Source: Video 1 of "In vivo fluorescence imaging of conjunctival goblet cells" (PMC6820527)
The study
The authors test whether moxifloxacin, a fluorescent antibiotic eye drop, can serve as a label for non-invasive microscopy of the conjunctiva, including its mucin-secreting goblet cells, in excised mouse tissue and in living rats.

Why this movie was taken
It is part of the live imaging test. A gas-anaesthetised 15-month-old rat received moxifloxacin drops on the left eye for 3-5 min, then the eyelid was rolled open and taped. Single-panel confocal fluorescence microscopy, 405 nm excitation; green is emission at 430-650 nm, attributed to moxifloxacin. Stated speed 7.3 frames/s; stated field 387.5 × 387.5 µm at 512 × 512 pixels (this file is 512 × 470). No clock or scale bar is visible in the frames supplied. The conjunctiva is strongly curved, so only part may be in focus at once, and breathing can move the tissue.

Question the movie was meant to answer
What cellular structures, if any, can be seen in the living conjunctiva with this label, and how are they distributed?

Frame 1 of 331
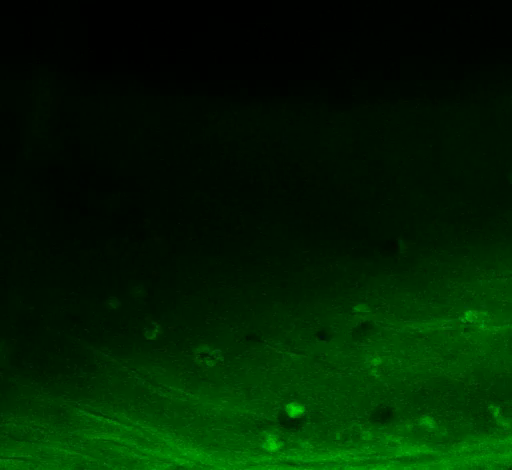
The conjunctiva is a stratified mucosa whose goblet cells sit among the surface epithelial cells, store gel-forming mucin (mainly MUC5AC) in a swollen apical granule mass and discharge it into the tear film, where it lubricates the eye and traps debris and shed cells. Moxifloxacin, soluble in water yet able to cross membranes, enters tears and tissue from the drop; the experiment asks whether it accumulates in goblet cells enough to reveal them in a living eye.

At this moment moxifloxacin fills a diffuse layer rather than outlining an epithelium: I see no mosaic of cell borders and no goblet cell clusters. Scattered through it are bright, often granular or ring-like bodies roughly 10–20 µm across, and dark round gaps of similar size that hold little drug. The bright bodies could be shed epithelial cells, immune cells or isolated goblet cells; the gaps could be cells that exclude the drug, or droplets. Fine curving strands run through the brightest zone, probably mucus threads in the tear layer, though surface folds or stromal collagen would look similar. The plane may therefore lie in the mucus and tear film just above the epithelium. The dark half probably reflects the curved tissue leaving the focal plane, not unlabelled conjunctiva.

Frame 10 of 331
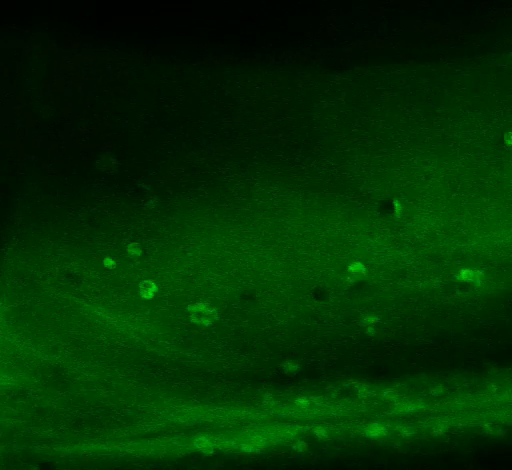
The conjunctiva moves here as one piece: over about 1.2 s the bright bodies and dark gaps travel together by about 30 µm, keeping their spacing, mostly in the second half of the interval. Breathing could drive this, as could an adjustment of stage or focus.

This shared motion makes freely floating debris unlikely and weakens my tear-film reading: the bodies are probably held in tissue, although an adherent mucus gel could also carry them. As the curved tissue shifts through focus, they sharpen into rounded cells, one a ring and another a rosette of moxifloxacin-rich lobes around a dark centre. Their brightening is therefore better explained by focus than by drug uptake. The rosette could be a small goblet cell group, but an immune cell cluster remains possible.

The strands beside the bodies fade as these sharpen, so they probably lie at another depth, which fits stromal collagen as well as mucus. A row of labelled bodies also emerges along a neighbouring band, perhaps a mucosal fold, suggesting uneven cell distribution.

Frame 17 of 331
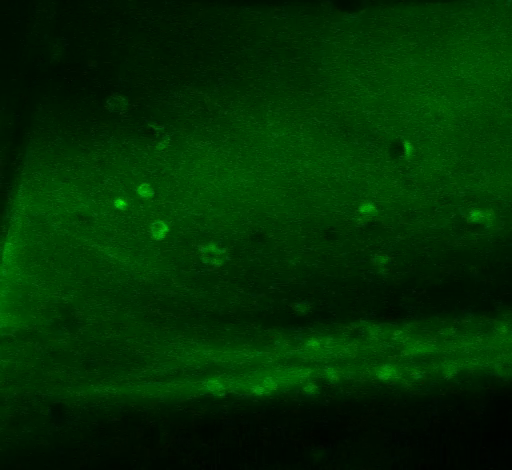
The conjunctiva keeps travelling as a single sheet: the ring, the rosette, the drug-poor gaps and the bodies of the lower band all shift together by about 45 µm in 1 s, at nearly constant speed and without reversal. A breath should carry tissue out and back, so a stage movement or slow slide of the eye now seems likelier as the main cause.

A smaller shift in depth probably rides on this. The rosette and strands dim, recover and dim again while the faint cells near the dark margin become clearer, which fits breathing or pulse moving a curved surface through focus. The cells themselves neither change position nor visibly release mucin.

The lower band carries moxifloxacin-rich bodies along both edges of a streaky core. This could be a mucosal fold cut across, with epithelial cells flanking stroma, though an immune cell row beside a vessel remains possible. One gap keeps its bright crescent on the same side throughout, so the pair is probably a single attached structure, such as a cell with drug-rich cytoplasm pushed aside by unlabelled contents.

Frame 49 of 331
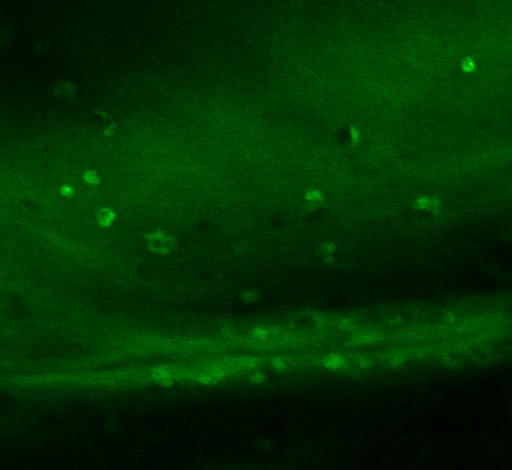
The conjunctiva itself changes little over these 4.4 s. It shifts about 8 µm in one direction, rests, moves about 40 µm at right angles to that, slows and stops. Breathing would not be expected to drive a stepped path with pauses and a turn, so someone steering the stage is now clearly the best explanation.

Beneath this the tissue rocks through the focal plane about every 0.75 s, some 80 times a minute, changing the glow by roughly 5-10%. The far part of the broad surface brightens as the band and nearby cells dim, and the reverse, as a tilted surface would do. That rate lies within the 50-90 breaths a minute reported in rats under isoflurane (PMC11979124) and far below a rat's heart rate, so breathing is the likeliest driver and drug gain or loss is not needed.

The new area contributes one compact moxifloxacin-rich cell about 11 µm across, standing alone. Labelled cells are therefore scattered singly over the broad surface and crowded along the band, consistent with sparse goblet cells. Resident immune cells still fit, because crawling at micrometres per minute would not show in so short a time. No cell visibly discharges its contents.

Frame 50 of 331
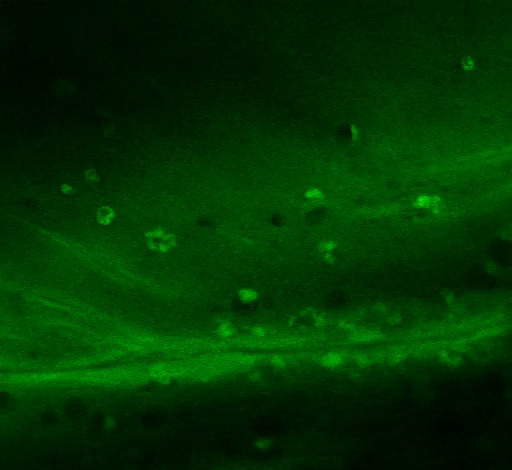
The conjunctiva jumps in depth within one frame, about 0.14 s, while sliding sideways by only 1-2 µm. A breath or pulse could do this, as could a focus step. The cells on one flank fade as those beside the band sharpen, as expected of a curved tissue crossing the focal plane. Drug uptake or mucin discharge would hardly act so fast and in opposite directions at once.

The shift sections the same cells at new levels. The ring cell now shows a clear drug-poor interior within a granular, moxifloxacin-rich shell. This could be a nucleus within drug-loaded cytoplasm, fitting an immune cell, though a goblet cell's granule mass remains possible. Another drug-rich body now has a dark gap beside it, so the earlier crescent pairing recurs.

The strands sharpen together with the rosette and run into the band, so my earlier depth separation looks doubtful. They probably are stromal collagen.

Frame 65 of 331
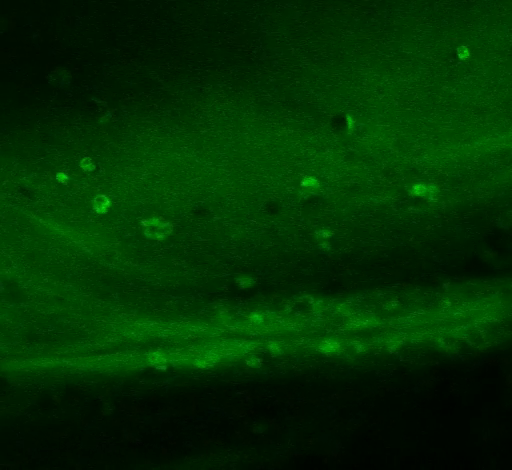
The conjunctiva swings deep through the focal plane, holds there and snaps back. The flank with the ring cell and rosette dims as the opposite flank beyond the band lights up; the new level lasts about 1.4 s, and within another 0.3 s the tissue has returned to the level it held just before the jump. A sideways excursion of about 11 µm goes out and largely reverses with it, and a separate slide across the band begins as it ends. An out-and-back movement fits a bodily motion, perhaps a deep breath or a small eye movement, better than a focus step. It is larger and slower than the 0.75 s rocking, so it is probably not one of the same breaths. Moxifloxacin content and mucin release need not have changed.

The swing acts as a depth scan. Along the band, crisp fibres give way on the return to rounded, granular, moxifloxacin-rich cells at its edges, so fibres and cells occupy different levels. This corrects my last note, which doubted that separation. Collagen beneath an epithelium would fit, but the movie does not show which layer is deeper, so mucus stays possible.

Several drug-rich bodies on the far flank abut round drug-poor gaps, making the pairing a recurring arrangement. The gaps may be unlabelled cell contents or droplets; goblet identity remains unproven.

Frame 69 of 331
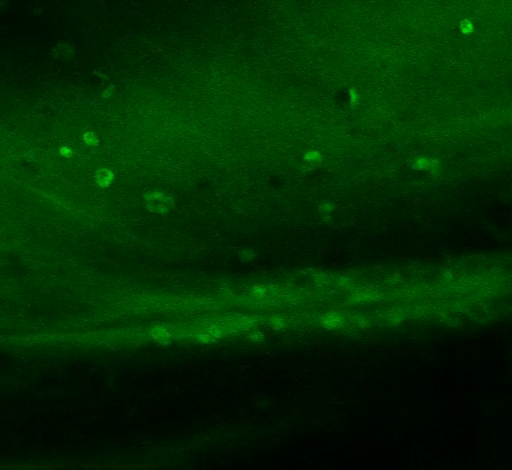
The conjunctiva slides about 20 µm across the line of the band in roughly 0.55 s, carrying every cell almost equally and without reversing. Surface cells and band cells therefore belong to one coherent tissue, probably being moved by the stage. The large depth swing of the previous interval does not recur, and only slight softening of the fibres and some cells suggests residual depth motion.

The dark strips flanking the band travel with it, so they are not uneven illumination fixed in the field. They probably mark grooves where the surface dips out of focus, which supports the mucosal fold reading over a flat vessel, though tissue taking up little drug would look the same.

On the band's outer edge, one moxifloxacin-rich patch resolves into two or three touching round lobes. This could be a small goblet cell cluster, but grouped immune cells or one lobed cell remain possible. No cell changes place relative to its neighbours or visibly releases its contents.

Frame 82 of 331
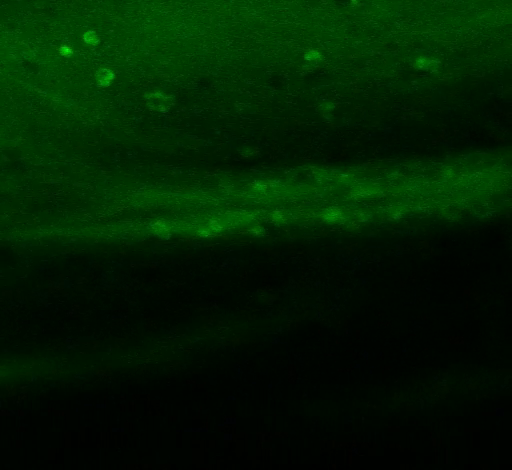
The conjunctiva is again carried as one sheet, about 80 µm across the line of the band in 1.8 s. It slides, rests for about half a second, then accelerates without reversing, which fits stage steering better than breathing. Ring cell, rosette and band cells keep their arrangement; the slight narrowing between them and the band is expected from tissue moving during the scan, so I do not read it as the fold contracting.

Beyond the band, a second faint moxifloxacin-bearing ridge comes into fuller view, roughly parallel to the first, with a hint of a third. Repeated ridges separated by dark strips support mucosal folding. The fornix is normally pleated, letting the eye rotate, but everting and taping the lid could also wrinkle bulbar conjunctiva, so this does not settle the region.

Rounded drug-rich cells remain crowded along the first band, whereas none are resolved on the fainter ridges, probably because those lie out of focus. No cell visibly discharges its contents.

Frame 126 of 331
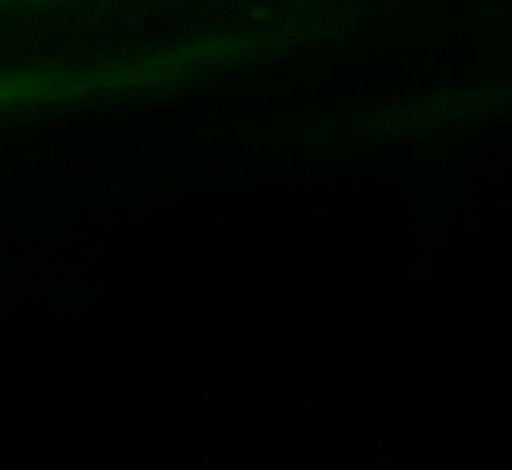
The conjunctiva is carried about 210 µm across its folds in 6 s: a short move, a rest, a fast slide of roughly 125 µm in 1.1 s, a pause of about 1.4 s, then a second slide of about 75 µm and a stop. The first band leaves the field, which fits stage steering in search of new tissue.

From about 2.4 s, during the pause, the tissue swings into focus for about 1.5 s and falls back, with another sideways excursion of about 11 µm. It is the second such swing, about 7 s after the first and equally long, so it looks like a recurring bodily movement. While it lasts, the second ridge shows crisp fibres and the third carries a few rounded, moxifloxacin-rich cells. My last note's guess that cells there were only out of focus therefore holds for the third ridge, and fibres with nearby cells recur across folds.

Between the first two ridges lie grouped drug-poor gaps about 10–20 µm wide, two with a bright body against them. Their grouping would suit goblet cells whose mucin excludes the drug, but other work reports that moxifloxacin labels conjunctival goblet cells (PMC10755591), and vacuoles or droplets fit too.

The final dimness of these ridges is therefore defocus, not drug loss or bleaching; the tissue newly carried in beyond them has not yet been seen in focus.

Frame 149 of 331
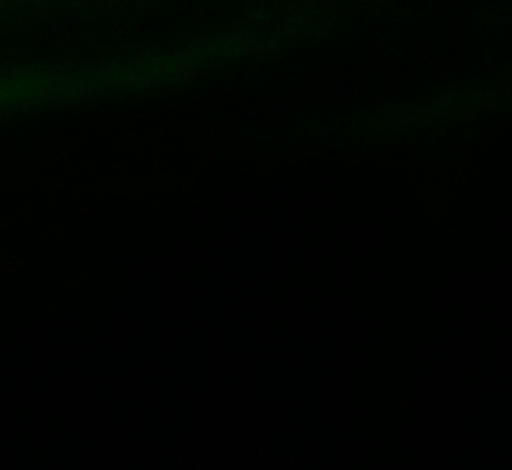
The conjunctiva rests in place for about 3 s: the two remaining ridges hold their positions to within about 2 µm, so the stage has probably stopped and the tissue is sitting out of focus. No cells or fibres resolve, and the one faint body beside the brighter ridge fades with it.

Both ridges brighten and dim together by roughly 10%, peaking about every 0.75 s, then lose nearly half their remaining glow in the last half-second. The regular pulsing argues against steady bleaching or washout as the main cause; it matches the breathing-rate rocking seen over the first band. The ridges now vary together, whereas earlier opposite flanks traded brightness, as expected if both lie on the same side of the focal plane. The final, shared drop is probably a further small movement away from focus.

The area beyond the ridges has never been seen in focus, so low drug uptake or a deep groove remains possible there. The empty view therefore says nothing about goblet cell density.

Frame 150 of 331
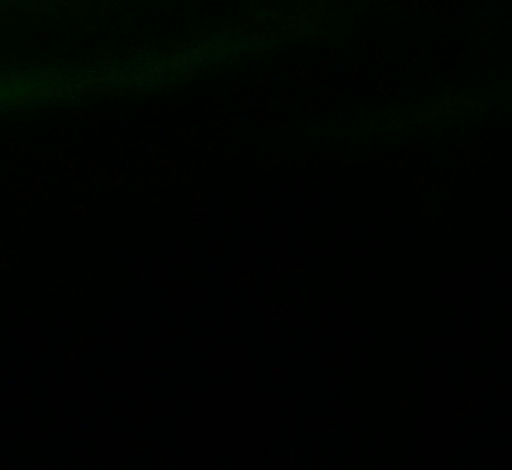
The conjunctiva does not visibly move sideways over this single frame, about 0.14 s. Both remaining ridges keep their position and spacing, so the tissue still appears parked, but both dim again, by roughly 10-15%, continuing the decline of the previous few frames. Two separate ridges fading together suits tissue drifting a little farther from the focal plane.

The ridges still hold detectable moxifloxacin as smooth, soft-edged bands, with a weaker haze between and above them. No rounded cells, drug-poor gaps or fibres resolve within them. Since the third ridge showed cells when it briefly came into focus, this blur probably reflects tissue away from the focal plane and not loss of cells or drug. The wider area beyond the ridges gives almost no signal, which defocus, a deep groove or poor drug uptake could each explain. One such frame cannot separate these, and it adds nothing about goblet cell number or mucin release.

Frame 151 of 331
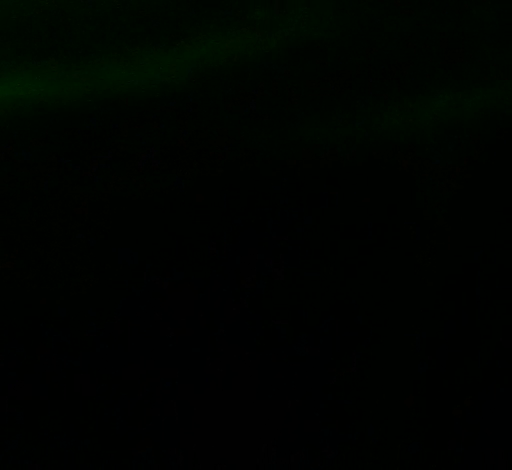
The conjunctiva still shows no sideways movement over this 0.14 s: both ridges stay within about 1 µm of their former places, so the tissue remains parked. Both glow more strongly with moxifloxacin, by roughly 15-20%, a larger one-frame rise than either showed in the preceding 3 s, and it reverses the recent dimming. Because both ridges share it, a small rise toward the focal plane is the likeliest cause; drug could hardly enter two ridges together so fast. One step in so faint a signal still cannot say whether a breath or another movement drives it.

The ridges remain smooth bands without resolved cells, drug-poor gaps or fibres, so any depth shift was too small to bring a cell layer into focus. The wide area beyond them stays almost without signal, leaving defocus, a groove and low uptake all open.

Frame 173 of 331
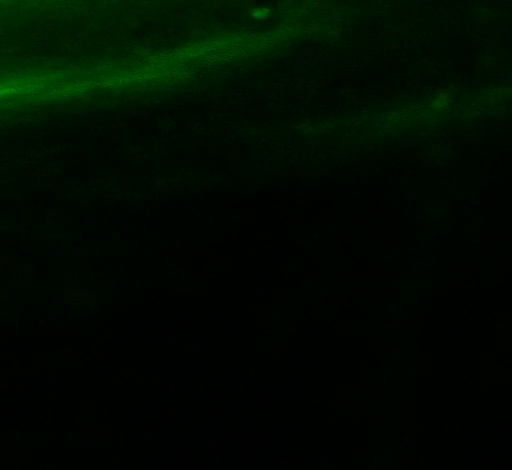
The conjunctiva is coming back toward the focal plane in an uneven way. Over 3 s the ridges brighten for about 1 s, dim by 1.5 s, then recover beyond their first peak. With the first rise the tissue moves about 11 µm sideways, then returns to within 1 µm of its starting place. That excursion, the 1.5 s length and a start about 7 s after the last swing mark it as the third in a regular series, now seen through blur. The later recovery has no such sideways step, so a slow focus adjustment or tissue rise probably adds to it. The recovery further weakens bleaching or washout as the cause of the earlier darkness.

Fine fibre-like streaks return in the brighter ridge. Beside it a moxifloxacin-rich body about 14 µm wide reappears against a drug-poor gap, probably one of the pairs noted between the first two ridges. Another, about 12 µm across, resolves on the fainter ridge, so labelled cells there persisted through the blur. Both could be goblet or immune cells.

Faint mottled signal also emerges in the nearer part of the dark area, so defocus hid some drug-bearing tissue there. The farther part remains unexplained.

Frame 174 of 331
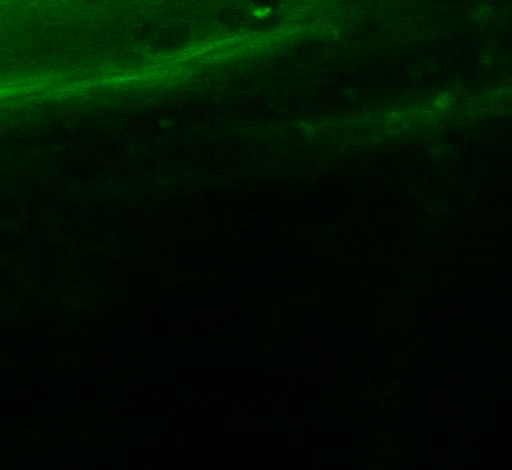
The conjunctiva moves closer to the focal plane within one frame, about 0.14 s, while sliding only 1-2 µm. Fibres sharpen in the brighter ridge as rounded, moxifloxacin-rich cells emerge along the fainter one, with a weaker one about 10 µm wide in the groove between. So many cells could hardly load drug together this fast; a breath or focus step explains it better, though video compression may exaggerate the abruptness. The labelled cells on this ridge are therefore more numerous than the last note could show.

The bright body beside the first of these ridges now looks two-lobed and lies inside a drug-poor space about 20-25 µm wide, so "against a gap" was incomplete. It could be a cell in a small epithelial pocket, or drug-rich cytoplasm or a nucleus beside unlabelled mucin; goblet identity stays unproven.

The far area remains nearly empty, so it probably lies deeper or holds little drug.

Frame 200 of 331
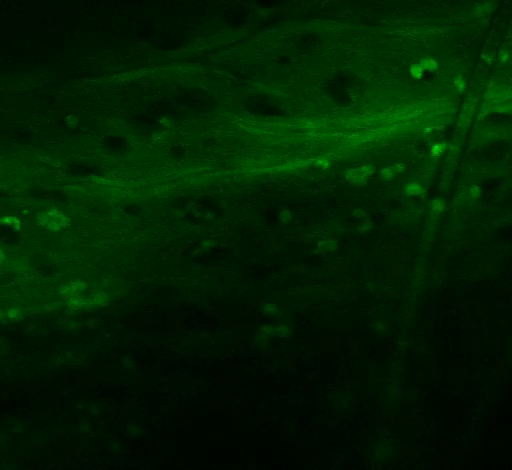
The conjunctiva stays put sideways while the focal plane sweeps through it in uneven steps: a gain in the first half-second, a pause with slight loss, then a stronger advance from about 1.3 s. The first ridge fades as cells farther out sharpen. With little reversal, a focus adjustment fits better than breathing.

The supposed groove proves to be continuous drug-bearing tissue, threaded by wavy fibres that are probably stromal collagen. Many labelled cells emerge beyond it, so depth hid much of the dark area and low uptake explains less of it. Several form granular clusters about 20-25 µm across, which could be goblet cell groups or immune cells.

In one large drug-poor gap the bright body appears, then fades while the gap persists. It therefore occupies only part of the gap's depth, like a cell in a pocket, though mucin beside drug-rich cytoplasm still fits.

A straight, dark-edged strand crosses the fibres, perhaps a vessel, nerve or hair; a finer branching dark line could be a capillary or crease.

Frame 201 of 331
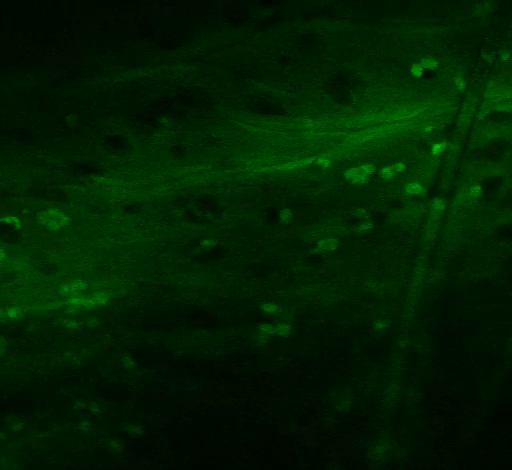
The conjunctiva takes a small step farther through the focal plane in the same direction, with less than about 1-2 µm of sideways movement in 0.14 s. Fibres and drug-poor gaps on the first ridge fade slightly as moxifloxacin-rich cells farther out sharpen, including a group now resolved into three bodies about 10-13 µm across. A focus adjustment could do this, but the step also comes close to 7 s after the last swing began, so the next of those recurring swings may be starting. Drug loading or mucin release would hardly be this coordinated.

The new level gives several labelled bodies a clearer drug-poor space beside them, extending that arrangement outward. Unlabelled mucin beside drug-rich cytoplasm, or cells in pockets, would both fit.

The straight strand loses clarity at its first-ridge end while its dark edges become clearer farther out. It therefore follows the tissue's tilt, as a vessel or nerve would, though a hair lying on the surface could too. A narrow dark line within the fibres also sharpens, probably a cleft between collagen bundles or a capillary.

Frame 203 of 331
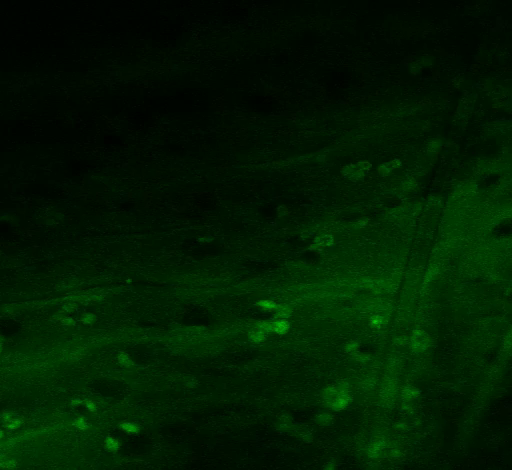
The conjunctiva passes much farther through the focal plane, in the same direction in both steps of about 0.14 s, while drifting sideways about 4 µm. The first ridge nearly vanishes as tissue farther out resolves. The speed, the sideways drift and the timing, about 7 s after the last swing began, match the onset of the earlier recurring swings, so a bodily movement now fits better than a focus adjustment.

The sweep sections individual cells. One body beside a drug-poor gap changes from solid to a ring, then to a granular, moxifloxacin-rich shell with a dark centre. A nucleus within vesicle-filled cytoplasm would explain this; in mouse intestine moxifloxacin collects in acidic secretory granules and in probable lysosomes (PMC6155010), so a secretory or an immune cell fits. Drug-poor mucin inside a goblet cell would also fit.

Farther out, the three-body group gains lobes and partly encircles a gap, and several new clusters appear near the straight strand. Labelled groups are thus widespread here. A second faint, roughly parallel strand also emerges; paired vessels or nerves are plausible, but hairs or creases remain possible.

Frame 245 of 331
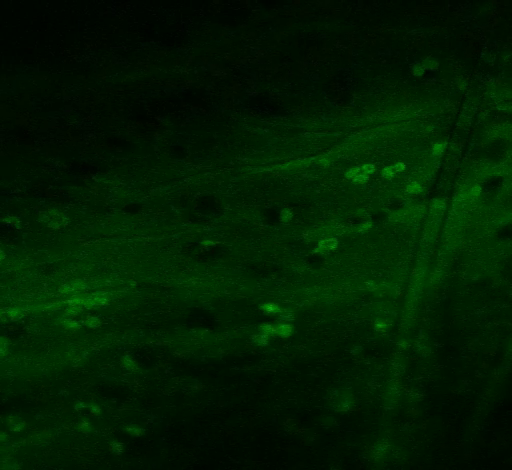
The conjunctiva completes another out-and-back swing and then settles. For about the first 1.2 s it goes farther the way it was already moving: outer cells sharpen, those nearer the first ridge fade, and the tissue slides about 8 µm sideways. By about 1.5 s the focus swings back toward its level at the start of this interval, and the sideways shift reverses by about 2 s. Over the next 4 s the focus creeps a little farther back, so fibres and cells nearer the first ridge gain again. The swing lasted about 1.5 s, like the earlier ones spaced about 7 s apart, so it was a recurring bodily movement rather than part of a steady focus change. Once it ends the smaller rocking, about every 0.75 s, is clear again and is likelier to be ordinary breathing.

As the tissue settles, two outer moxifloxacin-rich patches resolve into a trio and a pair of lobes about 10 µm wide, some ring-like, and another group shows more lobes along a fibre. Drug around an unlabelled nucleus or around unlabelled mucin would both fit. Large drug-poor gaps with a labelled body alongside recur here too, so clusters and gaps are widespread, but goblet identity remains unproven.

The straight strand moves with the tissue. Its interior darkens during the swing and turns bright between dark edges again afterwards, within about a second. A vessel remains possible, but no flow is evident, and an adherent, light-bending hair fits this reversible contrast better.

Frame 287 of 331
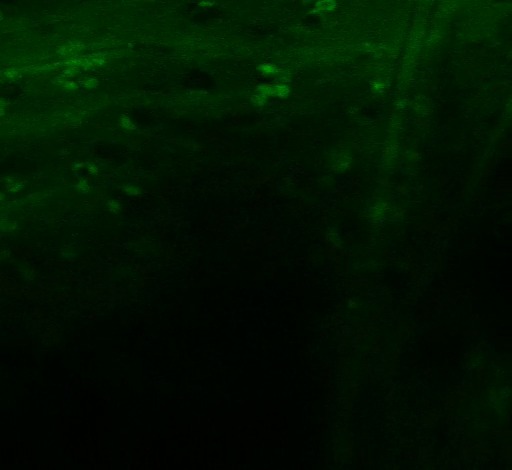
The conjunctiva is carried about 180 µm across its folds over 5.8 s, mainly in three slides separated by near pauses, which fits stage steering. During the first slide it also makes another depth swing. From about 1 s, cells near the first ridge vanish as outer ones sharpen; by about 2.6 s the earlier depth has nearly returned. It begins about 7 s after the last one and lasts about 1.5 s, so it belongs to the same recurring series, and a deliberate refocus is unlikely.

The swing samples tissue otherwise out of focus. It shows rings and petal-like rosettes about 20-25 µm across, whose moxifloxacin-rich lobes surround drug-poor centres, and crescents beside gaps. Goblet cell groups or immune cell clusters both fit. Part of the area now dark therefore contained labelled cells seconds ago, making defocus the clear cause there; the newest 130 µm or so remains untested.

At that level the straight strand has a dark interior between thin brighter edges, with labelled cells alongside; when the depth returns, its interior is bright between dark edges again. A vessel is plausible, since haemoglobin absorbs strongly near 405 nm, but absorption alone should not reverse with focus and no flow is visible, so a light-bending hair fits somewhat better.

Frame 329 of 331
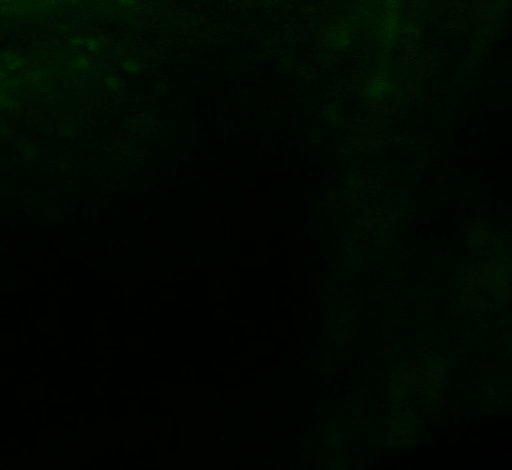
The conjunctiva is carried about 90 µm across its folds, nearly all within 1 s, and then parks, as stage steering would do. While it is parked, it swings through the focal plane from about 2.4 s, holds for about 1.5 s and falls back, with a sideways excursion of about 11-13 µm that also reverses. That coupled return argues against refocusing. It begins about 7 s after the previous swing, keeping the series near eight or nine a minute; this is slow for breathing in an anaesthetised rat, so deep breaths or eye movements are only guesses.

The swing tests part of the area entered last: beside the strand lie curved fibres and a few compact or elongated moxifloxacin-rich bodies, so drug-bearing tissue lies there. The other side stays mostly dark, still deep or poorly labelled.

Rings, rosettes and crescents beside drug-poor gaps reappear in the same arrangement, without visible mucin discharge. The strand again shows a dark core about 17 µm wide only while the swing lasts; a bright dot on its edge stays fixed, giving no evidence of flow, so vessel or hair remains open.

The final dimness is mostly defocus. The label reveals scattered and clustered cells in living conjunctiva, but not whether they are goblet or immune cells.

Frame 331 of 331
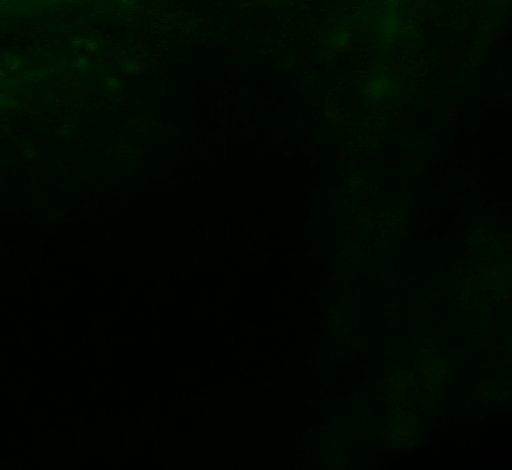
The conjunctiva does not visibly change over these last two frames, about 0.27 s. The small group of moxifloxacin-rich bodies, the separate bodies beside it and the bright spot on the strand all stay within about 1-2 µm of their places. Slight differences in their glow are no larger than frame-to-frame flicker, so the tissue is parked between any breath-like swings, and neither drug loss nor mucin discharge can be read from it.

The labelled cells still stand out where tissue lies near the focal plane, while the wide dark area between them and the strand stays almost without signal. That area probably lies mostly out of focus, though poor uptake remains possible in parts. The movie therefore shows where labelled cells can be found, singly and in groups, but not their density, and their identity as goblet or immune cells would need a mucin or leukocyte marker in the same tissue.

